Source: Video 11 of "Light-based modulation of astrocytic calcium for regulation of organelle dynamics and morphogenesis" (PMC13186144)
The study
The authors use brief mercury lamp illumination to alter calcium activity in cultured primary rat cortical astrocytes, and combine this with live imaging to examine calcium signals and organelle movement in the cells' processes.

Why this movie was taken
It is one of a series in which different organelles are filmed together with calcium under the same protocol, a 4-s lamp exposure (7.3-9 mW, EGFP filter set) that the authors call "Local" illumination. The astrocytes express the calcium sensor GCaMP6f (green, brighter when calcium rises) and LAMP1-mCherry (magenta), which marks late endosomes/lysosomes. Single merged panel, Airyscan Fast mode, stated interval 0.5 s; the printed clock runs from 152 to 189 s, so this appears to be an excerpt of a longer recording. The exact moment of the lamp exposure relative to this clock is not stated. Scale bar 5 µm.

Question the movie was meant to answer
How do late endosomes/lysosomes behave over time in an astrocyte under this illumination protocol, and does their movement bear any relation to the calcium signals nearby?

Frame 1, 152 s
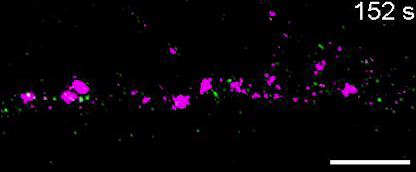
An astrocyte process moves late endosomes and lysosomes along its microtubules, with kinesins generally driving them outward and dynein back toward the soma, while tethers and actin hold others in place. LAMP1-mCherry marks their membranes. Calcium could affect this traffic through motor adaptors, actin or fusion machinery, and lysosomes themselves store calcium and can release it through channels such as TRPML1. GCaMP6f reports cytosolic calcium, so the experiment can ask whether organelles stop, start or change direction near calcium signals under the lamp protocol.

At 152 s, LAMP1 compartments line up along a narrow track, as expected for organelles confined to a thin process. They range from puncta of a few hundred nanometres, probably single vesicles, to bodies about 1 µm across, which may be enlarged lysosomes or tight clusters; two of these lie almost touching. A few compartments sit off the main track, perhaps in side branches or a wider part of the cell.

GCaMP6f does not fill the process, so no process-wide calcium rise is evident. It appears only as small spots, some beside the paired large bodies. These could be calcium microdomains, but sensor aggregates or detector noise are also possible, and one frame reveals neither movement nor the response to light.

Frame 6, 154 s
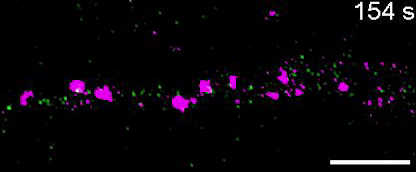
One of the paired lysosomes is now being carried along the process by microtubule motors, while its partner stays in place. The lower organelle slides past the upper one, overlapping it briefly, then emerges on the other side and keeps going toward the region where LAMP1 compartments spread out more widely. It covers about 2 µm in roughly 2.5 s, close to 0.8-0.9 µm/s, with steady steps in one direction. That fits kinesin or dynein transport rather than diffusion, but the soma's position is unknown, so the motor cannot be named.

The clean separation shows two distinct organelles that passed without lasting fusion or tethering. The large bodies further along barely shift, so control is local to each organelle: the stationary ones are probably tethered or have their motors balanced.

GCaMP6f still shows no process-wide rise. Its spots mostly change from frame to frame, including those beside the pair, so they cannot be linked to this run.

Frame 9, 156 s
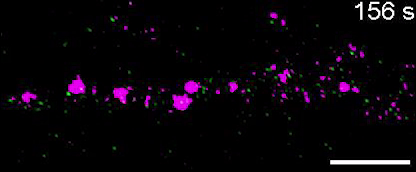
Transport now runs in both directions within this short stretch of process, so each lysosome is governed by its own motors rather than by a shared command. The organelle that passed its partner covers nearly 1 µm more, mostly at the start, then almost stops. It may have met a tether or obstacle, or its motors may have detached or become balanced.

Farther along, a second lysosome moves the opposite way, about 0.9 µm in 1.5 s, and ends up against a large body that has held its place. The opposing runs could use kinesin and dynein, or one motor on microtubules of mixed polarity. The contact could be a passing encounter, docking or the start of fusion; the two outlines remain distinguishable.

GCaMP6f still shows only spots that change between frames, with no process-wide rise. The slowing and the opposite run therefore have no clear calcium trigger here, though the sparse signal could miss a small local one.

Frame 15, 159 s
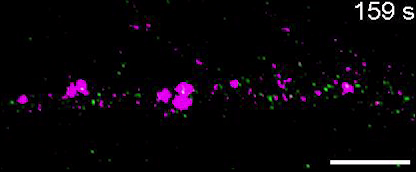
The lysosome that passed its partner and then stalled now runs again in the same direction and reaches the close pair, so its stop at 156 s was a pause within one journey rather than an anchoring. It covers about 1.9 µm between two images, waits a little over a second, then creeps another 0.6-0.8 µm and stops beside the pair, about 6 µm from where it started. The single jump, near 3.5 µm/s, is fast for motor transport; a sudden release of tension may have helped, or a similar organelle may have replaced it between images, although no second body is left behind.

The pair draws together, mainly because the upper organelle shifts back slightly. They now touch but keep two outlines, which suggests docking or crowding rather than fusion. Farther back, the partner it left behind resolves into two bodies, by fission or by a hidden neighbour sliding out.

GCaMP6f spots briefly line up obliquely near 158 s, probably in a thin side branch. They follow the fast run and fade at once, so they cannot have triggered it.

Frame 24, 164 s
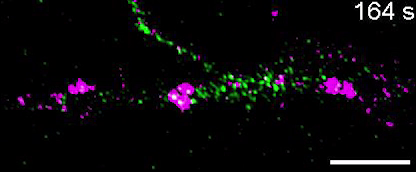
Calcium now rises in part of the astrocyte: GCaMP6f lights up a thin side branch and the stretch of main process it joins, while the process beyond the three-lysosome cluster stays mostly dark. The rise is absent just before and appears in both places within about 0.5 s, so its direction of spread cannot be read. Its confinement to the cell's outline argues against stray lamp light. ER release through IP3 receptors or calcium entry across the plasma membrane could produce it. The branch, already dotted with LAMP1 vesicles, supports the earlier suggestion of a side branch.

Fast lysosome transport had already begun. A large body enters at the outer edge of the broad region at 163 s and runs toward the branch junction, covering about 5 µm in 1.6 s, near 3 µm/s and therefore motor-driven. It slides over a large stationary lysosome and lies on its far side by 164 s, still touching it, so it passed rather than joined. Most of this run came before the visible calcium rise.

Earlier in the interval, the body that approached the pair docks against it by 160 s, and the trio then stays together as a tight cluster, still partly outlined.

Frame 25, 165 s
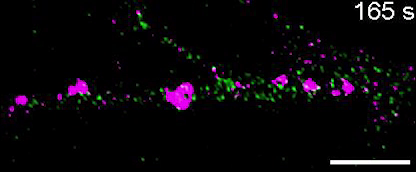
The running lysosome keeps its pace as calcium rises: having passed the stationary lysosome in the broad region, it draws clear of it and covers another 1.4 µm toward the branch junction within about 0.5 s. That is close to the speed it had before the rise, so its separation from the stationary body is the continuation of a run already under way, not a response to calcium. The body it passed holds its place, with a smaller LAMP1 compartment beside it.

Nearer the junction, a LAMP1 compartment that has long sat at the edge of the broad region looks larger and more irregular, through focus or a small neighbour joining it.

GCaMP6f is already fading in the side branch and halves in the adjoining process, while spots increase in the broad region. The first event is therefore brief where it began, probably as pumps clear calcium, and may be spreading weakly into the broad region.

The three-lysosome cluster beside the calcium zone stays put. Calcium has thus neither stopped the runner nor mobilised its stationary neighbours.

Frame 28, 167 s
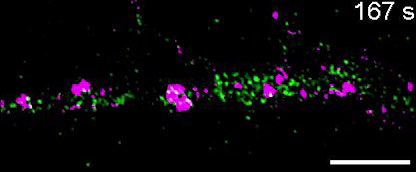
Calcium rises again in the main process, so the fade at 165 s was a lull rather than the end of activity. GCaMP6f is sparse just after 165 s, recovers first in the broad region at 166 s, and at 167 s is strong between there and the branch junction. A smaller patch lights up beyond the three-lysosome cluster, while the side branch stays mostly dim. The activity has thus moved about within the process over 2-3 s, as spread from the first event or separate release sites, probably through ER release or calcium entry.

The running lysosome makes one more fast advance, about 1.6 µm in 0.5 s, then slows roughly threefold, to under 1 µm/s, as it reaches the irregular LAMP1 compartment near the junction. They share one elongated outline at 166 s but are separate bodies by 167 s, one with a thin extension, perhaps a tubule. The runner probably passed its neighbour, although they could have exchanged membrane. Crowding by that compartment could explain the slowing, but this is also near the edge of the stretch where calcium rose at 164 s, so a local calcium effect cannot be excluded. The three-lysosome cluster still holds its place.

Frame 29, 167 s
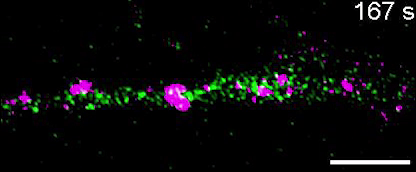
Calcium now rises along nearly the whole visible stretch of main process, the first time in this movie it has done so. Within about 0.5 s, GCaMP6f signal fills the roughly 5 µm gap between the two earlier patches and runs past the three-lysosome cluster. It thins in the broad region, and the side branches stay dim. The earlier patches may therefore have been the first visible parts of one rise rather than a purely local source. Regenerative ER release through IP3 receptors could join them, but near-simultaneous calcium entry along the process would look similar at this interval.

The large lysosomes do not respond together: the three-lysosome cluster and the group beyond it hold their places as calcium rises around them. Near the junction, the two separated bodies shift by no more than about 0.4 µm, and the thin extension is no longer visible, having retracted, detached or left focus. Half a second is too short to exclude a delayed effect on transport.

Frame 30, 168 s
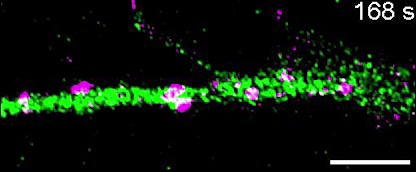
Calcium has become a strong, cell-wide signal in this field: GCaMP6f now brightens the main process almost continuously and spreads across the broad region, which was sparse at 167 s. The brightest stretch is the narrow process around and beyond the three-lysosome cluster, where the signal had been patchy, while the side branch shows only a thin line of spots. This fits regenerative ER release, perhaps reinforced by calcium entry, but the interval is too coarse to show where it began. The dark surroundings argue against lamp light as the source.

A small gap in the sensor holding a LAMP1 spot is probably an organelle excluding cytosol.

Most large lysosomes keep their places through the rise, including the trio and the group beyond it, which lies along the process edge. Near the junction, one of the separated bodies shifts about 0.7 µm toward the trio and its neighbour moves only slightly. Calcium has therefore not imposed an immediate general stop or start; slower effects remain possible.

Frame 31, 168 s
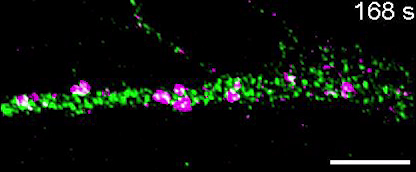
The calcium rise has passed its peak for now: GCaMP6f thins within about 0.5 s from a nearly continuous fill to separate patches, most clearly in the broad region and near the junction. Pumps such as SERCA and PMCA are probably starting to outpace calcium release or entry, although the earlier lull reversed, so this dip may too. The side branch stays faintly active along its outer part.

The running lysosome, which had slowed near the junction, picks up speed again just after the peak. It advances about 1.0-1.2 µm toward the trio in one image and overlaps a smaller LAMP1 compartment that has sat at that spot since early in the movie, too directed and fast for diffusion and probably motor-driven. High calcium has therefore not arrested its motors. The trio loosens as one member slides about 0.7 µm farther along the process, leaving three distinct bodies, which strengthens the case for docking without fusion. The group beyond it now shows two lobes.

The trio's loosening follows the calcium peak, so a delayed release from tethers is possible, but similar separations occurred before it.

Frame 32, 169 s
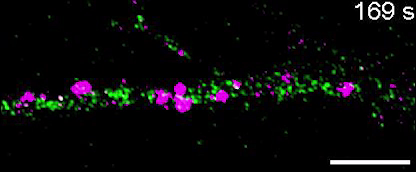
The astrocyte keeps clearing calcium: GCaMP6f thins further along the whole main process, leaving short patches beyond the trio and toward the broad region, and only a few spots remain in the side branch. The decline is now continuing rather than reversing as the earlier lull did. This fits SERCA and PMCA outpacing release or entry, helped by GCaMP6f's fast decay.

The running lysosome continues toward the trio as calcium falls, moving another 0.7-1.0 µm in roughly 0.5 s. It leaves the small LAMP1 compartment in its old place, so it slid past without a visible stop or lasting fusion. A small LAMP1 spot now lies just ahead of it, perhaps a vesicle it has met. The trio holds its place.

The two-lobed group farther along now has one rounded outline. Its members may have turned or packed together; fusion is possible, but earlier merged outlines later separated. Mobility is therefore still organelle-specific, and one runner's advance during the fall does not establish calcium control.

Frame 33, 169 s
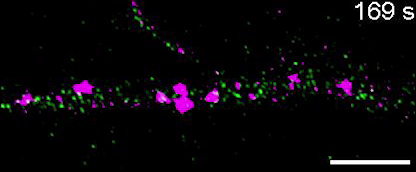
The astrocyte has now cleared most of the calcium rise: the GCaMP6f patches beyond the trio and toward the broad region have broken into scattered spots within about 0.5 s, and the side branch keeps only a thin dotted line. From strongest signal to near-sparse took roughly 1.5 s. Such a quick fall fits calcium release or entry having largely stopped while pumps and buffers remove the rest. In other work, astrocyte calcium ranges from short process microdomain events to global elevations of several seconds [PMC5524333]; this one is brief yet fills the visible process. Brevity does not exclude ER release: in this study's companion recordings, events under the same Local protocol appear in a control mouse astrocyte but not in one lacking IP3 receptors.

The lysosome near the junction keeps moving toward the trio, another 0.6 µm or so, and now occupies the place of the small LAMP1 spot ahead of it; overlap or fusion cannot be distinguished. It has run in the same direction from before the first calcium rise through the peak and clearance, so its motors require neither low nor sustained high calcium. The trio and the group beyond it stay put.

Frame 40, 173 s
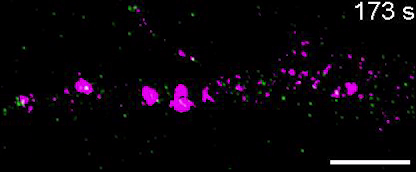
Calcium has returned close to its pre-rise level, while lysosome traffic through the trio continues. GCaMP6f flickers back in short patches beyond the trio around 170 s, then fades to scattered spots by 172 s, so pumps have cleared the rise apart from that brief local rebound.

The runner reaches the close pair at 170 s, and they share one large outline until 172 s. At 173 s the pair is again two bodies, while the third member first becomes broad, then is a larger, compact body about 0.7 µm farther from the pair than before. The runner has probably squeezed past and joined that third member, by close packing or possibly fusion; exchange of organelles within the crowd is also possible. Transport and contact thus continue at low calcium.

A forked LAMP1 compartment, perhaps tubulated or two touching vesicles, now sits near the junction. Many small LAMP1 vesicles also appear in the broad region, through arrival, dispersal of larger bodies or a focus shift.

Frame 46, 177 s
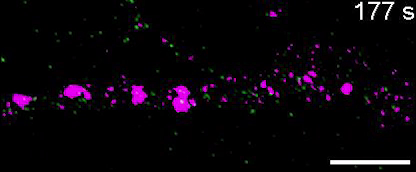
A lysosome leaves the enlarged third member of the trio and runs fast along a process whose calcium stays low. At 174 s the compact body resolves into two, so its earlier growth was packing rather than lasting fusion; the departing one is probably the runner that entered from the broad region at 163 s and squeezed past the pair, since it is of similar size and keeps the same direction. A narrow extension points ahead of it, as if motors were pulling its membrane. It then advances 1.1-1.6 µm per image, overlaps the large stationary lysosome at 175 s, emerges beyond it by 176 s, and at 177 s overlaps the compartment at the far edge. That is about 8 µm at 2.3-2.7 µm/s, much the same distance and speed as its run through the broad region at 163-165 s.

The passed lysosome and the pair hold their places, while the remaining third member changes shape and shifts about 1 µm the same way. GCaMP6f shows only short-lived spots. Because the same organelle probably ran as fast just before the calcium rise, the 168 s transient is not needed to explain this speed.

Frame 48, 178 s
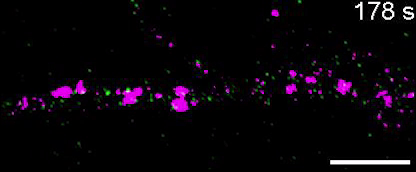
The runner now leaves the visible stretch of process: within about 0.5 s it has moved off the compartment at the far edge and only a sliver of LAMP1 signal remains at the limit of the field. The compartment it overlapped stays in its old place at its usual size, so that contact too was a pass, not fusion. In about 14 s one lysosome has thus probably travelled some 25 µm in a single direction, with a slow stretch near the junction and a pause at the trio.

Behind it, the large lysosome that the runner passed resolves into two. Its hooked edge at 177 s becomes a separate, smaller body, and by 178 s their centres are about 1.1 µm apart as the larger one stretches along the process. This could be fission under motor pull, but this body already showed two parts at 157-160 s, so a docked neighbour coming loose is likelier, perhaps disturbed by the passing runner. The remaining third member creeps another 0.5 µm in the runner's direction and becomes lobed, suggesting several packed organelles or a membrane under tension. The close pair stays put.

GCaMP6f shows only brief spots, including two near the third member at 178 s. They appear after the separation and its creep began, so they did not start either.

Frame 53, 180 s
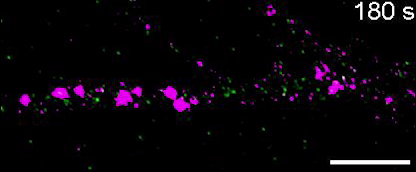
Large lysosomes along the process now mostly hold position and make short, local adjustments while calcium stays low. The third member of the old trio resolves into a larger and a smaller body, so its lobes were probably packed organelles, and the larger creeps about 0.5 µm in the runner's direction. In the long-stable close pair, the upper lysosome slides about 0.6 µm the same way in the last half second, still touching its partner. The two bodies farther along stay about 1.2 µm apart, and the larger rounds up, as if tension had eased. The compartment at the far edge holds its place, as it has since the start, so the runner went by without carrying it along.

In the broad region, large bodies vanish into small vesicles and reappear within 0.5 s, too fast for repeated fission and fusion; focus change is likelier, which weakens the earlier suggestion of dispersal.

GCaMP6f signal briefly overlaps several large lysosomes around 179-180 s. Local calcium release is possible, but so is autofluorescence or bleed-through, and the pair's slide follows without evidence of cause.

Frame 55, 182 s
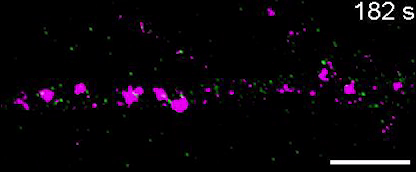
Motors keep pulling neighbouring lysosomes apart while calcium stays low. Beyond the old trio, the larger of the two bodies that resolved at 178 s barely moves at first, then advances about 0.7 µm toward the far edge within roughly 0.5 s. Its smaller partner stays put, so their centres are now about 2.1 µm apart. They are therefore independently controlled, although this does not tell fission from undocking.

The close pair loosens too: its upper member first stretches, staying linked to its partner by a narrow arm, then shifts about 0.6 µm the same way while the lower one holds and rounds up. This looks like a contact stretched by motor pull, perhaps about to give way. Nearby, the third member packs against its smaller neighbour again, so separation remains reversible. The far-edge compartment becomes irregular pieces, through tubulation, dispersal or focus change.

GCaMP6f shows only scattered spots. One lies between the pair at 182 s, after the stretching began, so it did not start it.

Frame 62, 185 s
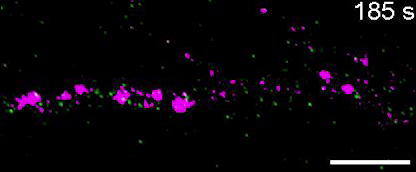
The small LAMP1 organelles are now the most mobile, while most large lysosomes hold or creep and calcium stays low. A small body appears beyond the third member at 183 s. By 184 s it, or a similar one, lies about 2 µm farther along, past the smaller of the two separated bodies, where it stops. That is about 2 µm/s, motor-like speed, although its source is unclear: it may have peeled off the third member.

The stretched contact between the close pair gives way early, as suspected. The two then stay near 1.6 µm apart, so neither was under a strong continued pull. Another small body appears beside the lower one, and later only a bulge remains there, probably from docking.

The large lysosome farther along creeps about 0.8 µm toward the compartment at the far edge. The two touch at 183 s, part again at once, and at 185 s form one elongated outline; docking is likelier than fusion, given this and earlier reversals.

GCaMP6f shows only scattered spots, with a faint, brief cluster between the junction and the broad region around 183 s, away from these movements and so not an evident trigger.

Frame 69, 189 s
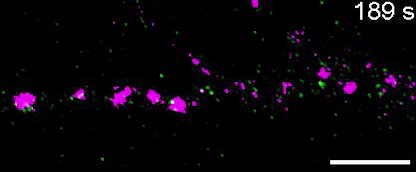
The large lysosomes end the excerpt mostly held in place, while smaller ones keep moving beside them at low calcium. The elongated compartment formed at the far edge rounds up and stays as one outline, making fusion somewhat more plausible, though tight docking still fits. The small body that ran past its neighbour at 184 s seems to dock against it by 187 s. The third member sprouts short projections on changing sides, either tubules or small neighbours, without travelling. The close pair shifts only slightly and touches again at 188 s.

In the side branch, two LAMP1 vesicles become aligned; the leading one has shifted roughly 1 µm toward the junction, slow enough for intermittent motor transport.

GCaMP6f shows only a faint scatter between the junction and the broad region around 187 s. Across this excerpt, lysosomes ran, stopped and docked before, during and after the 168 s calcium rise, so no consistent coupling is evident; an effect of the lamp cannot be judged without its timing.

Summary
In an astrocyte process, kinesin and dynein probably carry LAMP1-positive late endosomes/lysosomes along microtubules, while docking, tethers or opposed motors hold others in place. From 152 to 160 s, with GCaMP6f signal sparse, one lysosome left its partner, ran about 6 µm with a pause and docked at a close pair, making a trio; another moved the opposite way. At 163 s a second runner entered from the broad region near 3 µm/s, passed a stationary lysosome and slowed near the branch junction at 166-167 s. Calcium meanwhile rose at 164 s in a side branch and the adjoining main process, dipped at 165 s, then filled most of the visible process at 168 s and fell to scattered spots within about 1.5 s. The runner sped up again as calcium peaked and fell, paused at the trio at 170-172 s, and a body of similar size then ran on at about 2.5 µm/s and left the field at 177 s. It was probably one organelle, crossing about 25 µm in 14 s. Most other large lysosomes held their places during the peak; the trio loosened from 168 s and was spread apart by 183 s.

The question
Partly. Lysosomes alternate between pauses, directed runs and reversible contacts, each largely on its own schedule. The long-distance runner gives the best comparison within one organelle: it moved the same way before, during and after the calcium rise, fast at 163-165 s and again at 174-177 s when calcium was low. Calcium therefore neither started its transport nor stopped it. It did slow about threefold near where calcium first rose, but it was then meeting another LAMP1 compartment, and it sped up again around the much stronger peak. In cultured astrocytes, raising calcium with ATP modestly shortened late endosome/lysosome tracks over 30 s [PMC3423045]; no such general slowing is visible here. A delayed, local effect remains possible, because the trio starts to loosen at 168 s. One transient in one process cannot separate that from chance, weak calcium signals may be missed, and the effect of illumination cannot be judged without lamp timing or an unexposed control.

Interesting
1. The runner overlapped at least four stationary LAMP1 compartments and emerged each time (163-165, 166-167, 168-169, 175-176 s), and other merged outlines also came apart. Passing and reversible docking may be common, and lasting fusion rare. I am fairly sure of the separations, less so of the runner's identity through the trio, and brief content exchange is possible. Dextrans of different colours loaded into separate lysosome pools would test for mixing.

2. After the transient, three large lysosomes that had held still for 8-25 s crept the runner's way: the trio's third member from 168 s (about 3 µm in all), half of the body beyond it from 177 s, and the pair's upper member from 180 s. Calcium might loosen tethers with a delay of seconds; alternatively, the passing runner may have jostled neighbours loose, since the body beyond the trio split within about a second of its passage, although the third member moved before it arrived. Confidence is low for either. Comparing departures after runs with and without a calcium event, and with BAPTA, would separate them.

3. Calcium appeared in the side branch and junction, then the broad region, before filling the main process (164-168 s), and the branch stayed dim at the peak. The branch region might initiate events, or two events may have overlapped. Confidence is moderate for the order and low for initiation. In a companion movie, events under the same protocol were absent from an astrocyte lacking IP3 receptors, which favours ER release; faster imaging here would show the direction of spread.

